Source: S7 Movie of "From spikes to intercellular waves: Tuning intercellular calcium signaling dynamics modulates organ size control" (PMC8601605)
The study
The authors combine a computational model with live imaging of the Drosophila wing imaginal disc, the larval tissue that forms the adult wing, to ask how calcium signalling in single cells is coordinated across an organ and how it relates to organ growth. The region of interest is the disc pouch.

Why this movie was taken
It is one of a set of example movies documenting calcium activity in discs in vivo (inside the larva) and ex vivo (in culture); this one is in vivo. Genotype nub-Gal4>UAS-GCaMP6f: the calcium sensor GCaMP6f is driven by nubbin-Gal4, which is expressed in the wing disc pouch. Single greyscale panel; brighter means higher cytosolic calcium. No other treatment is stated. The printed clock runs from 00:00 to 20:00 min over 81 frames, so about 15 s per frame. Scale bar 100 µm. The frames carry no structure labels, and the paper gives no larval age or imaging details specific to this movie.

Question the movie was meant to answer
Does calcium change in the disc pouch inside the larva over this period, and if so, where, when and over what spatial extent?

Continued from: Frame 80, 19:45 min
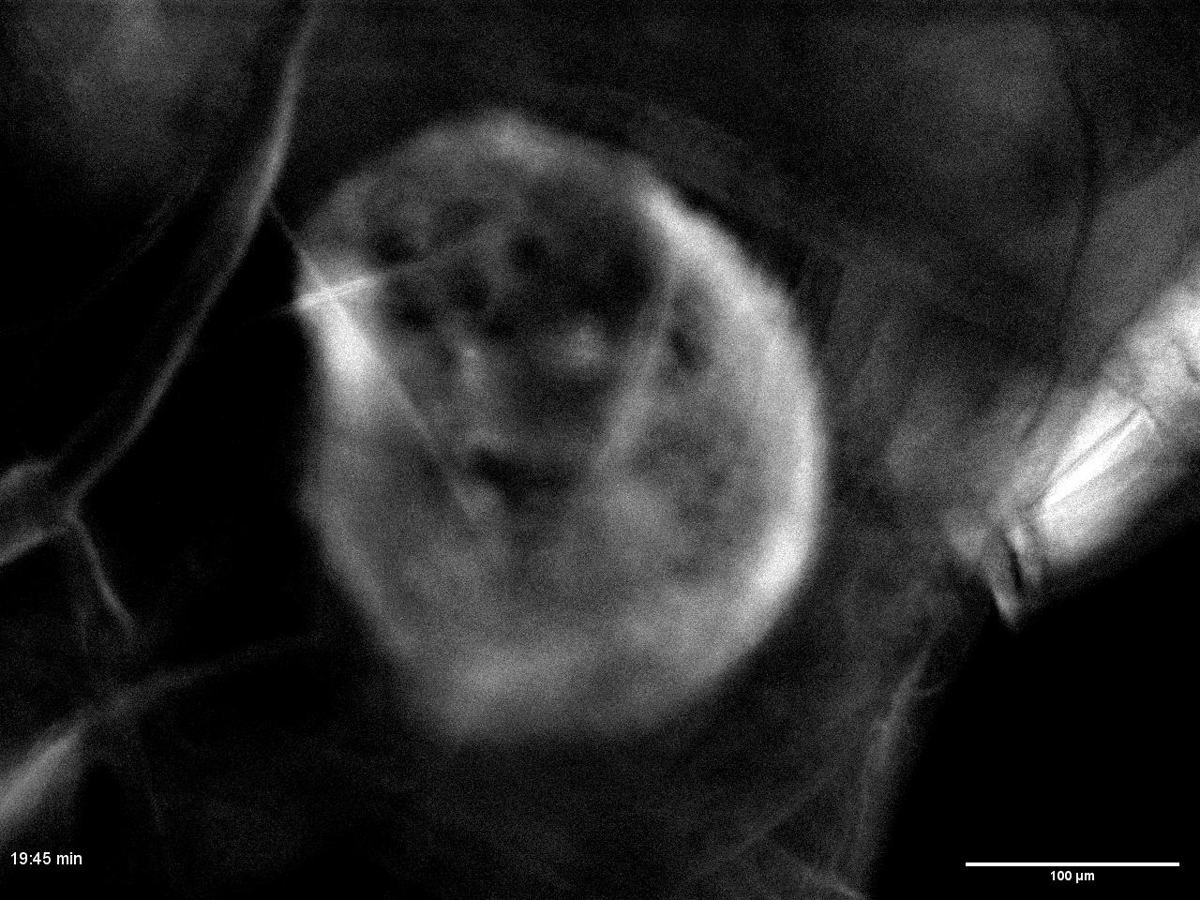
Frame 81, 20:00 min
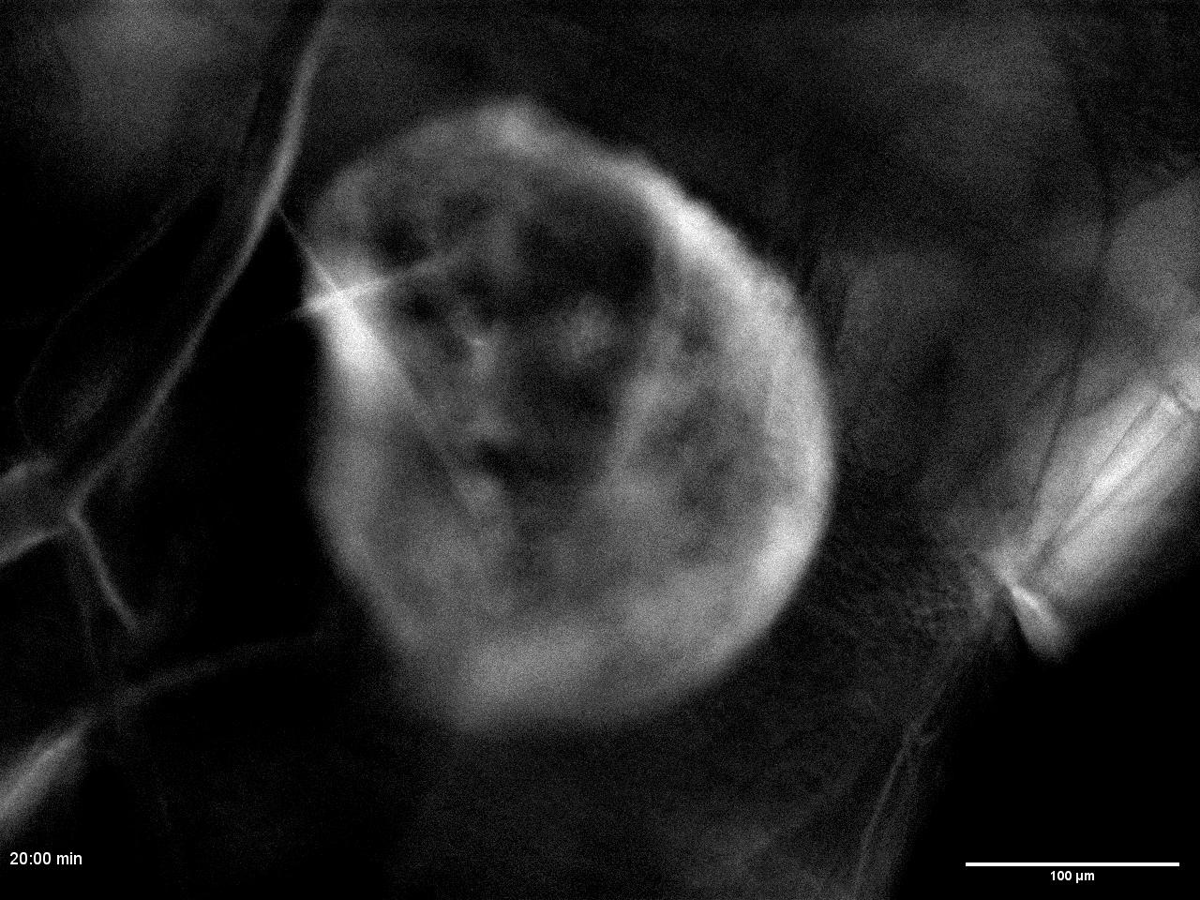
The pouch cells end the movie at rest, while the larva's body wall partly relaxes. Its tight creases open into a single pinch, its fine lines straighten, and its brightest streak weakens as the tissue shifts, which fits muscle lengthening or sliding out of focus. The disc moves only about 5 to 10 µm. The deeper group looks softer and fainter but keeps its roughly 50 µm spacing from the pinpoint. Nearby folds blur too, so a small focus change explains this better than calcium clearance. The rim facing the wall stays bright without a front advancing inward.

Over 20 minutes, calcium did change in the intact larva: one slow regional wave spread over roughly 100 by 45 µm, was relayed toward the tracheal branch and faded after about seven minutes. Nearly ten quiet minutes followed despite repeated deformation. Local IP3 production that supports a limited gap-junction relay would explain this, but neither was measured, and folds could hide other activity.

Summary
The wing disc pouch is a sheet of coupled epithelial cells. In other work on this tissue, slow calcium waves need the IP3 receptor, the gap junction protein Inx2 and SERCA, which refills ER stores (PMC4980486). Here GCaMP6f reports one slow regional wave. At 00:00 a small patch of cells was already bright while most of the interior was dim; a lobe on its rim side brightened by 00:30 and dimmed by 01:30, leaving a bright core. Cells near the body-wall rim began brightening at about 03:00 and formed a chain by 03:30. The signal joined the original patch by 04:30 and covered about 100 by 45 µm by 05:15, its front moving at roughly 0.4 µm/s. The earliest cells dimmed by 06:30, while others nearer the tracheal branch switched on at about 06:45. By 09:45 two small groups remained; the branch-side one faded by 10:15. The deeper group, probably the original patch's core, persisted but looks softer and weaker at 20:00. No second wave was visible, although the larva kept moving the disc. Limited IP3 production with local relay would fit, but neither was measured.

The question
Yes, calcium changes in the pouch inside the larva, but the movie answers only partly. Onset is seen from 03:00 to 03:30, near-peak spread at 05:15, the shift toward the tracheal branch from 06:45 to 07:45 and decline by 10:15. Activity stayed in the half of the pouch nearest the two fine branches, reaching roughly a tenth of the visible disc area, and no pouch-wide wave was visible. In other work, waves inside larvae also covered only part of the pouch, on average about a third (PMC4980486). The long quiet period is illustrated at 17:15 and 20:00. The regional wave is clear because it grew while disc shape and position changed little. Exact borders, rim brightness and weak signals are uncertain because of movement, folds and a single focal plane. One larva cannot show how typical this is.

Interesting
1. Persistent cells: the original patch was bright before the wave, which began some distance away, and its core outlasted it. A separate bright point about 45 µm from it kept the same place from 00:15 to the end, and the last group lit right beside it. These may be sites of high basal release, slow clearance or excess sensor. Confidence is high that the sites persist, low on cause. A co-expressed calcium-insensitive fluorophore and volumetric imaging would test this.

2. Confined relay: the wave advanced toward the tracheal branch but barely toward the body wall. Coupling, IP3 production or ER excitability may differ across the pouch. Confidence is moderate, since folds could hide spread. Repeated 3D imaging, with local innexin or IP3-receptor knockdown, would test it.

3. Movement and waves: the one wave began within two minutes of body-wall contractions at 01:00 to 02:30, yet a similar shift at 10:00 was followed by no visible spread. In other work, mechanical stress triggers such waves after a delay, and they sometimes follow strong larval movements (PMC4980486). Movement may trigger a wave only when cells are not refractory, or the timing may be chance; shifts from 19:00 came too late to judge. Confidence is low on cause. Controlled compression with ratiometric imaging would test it.

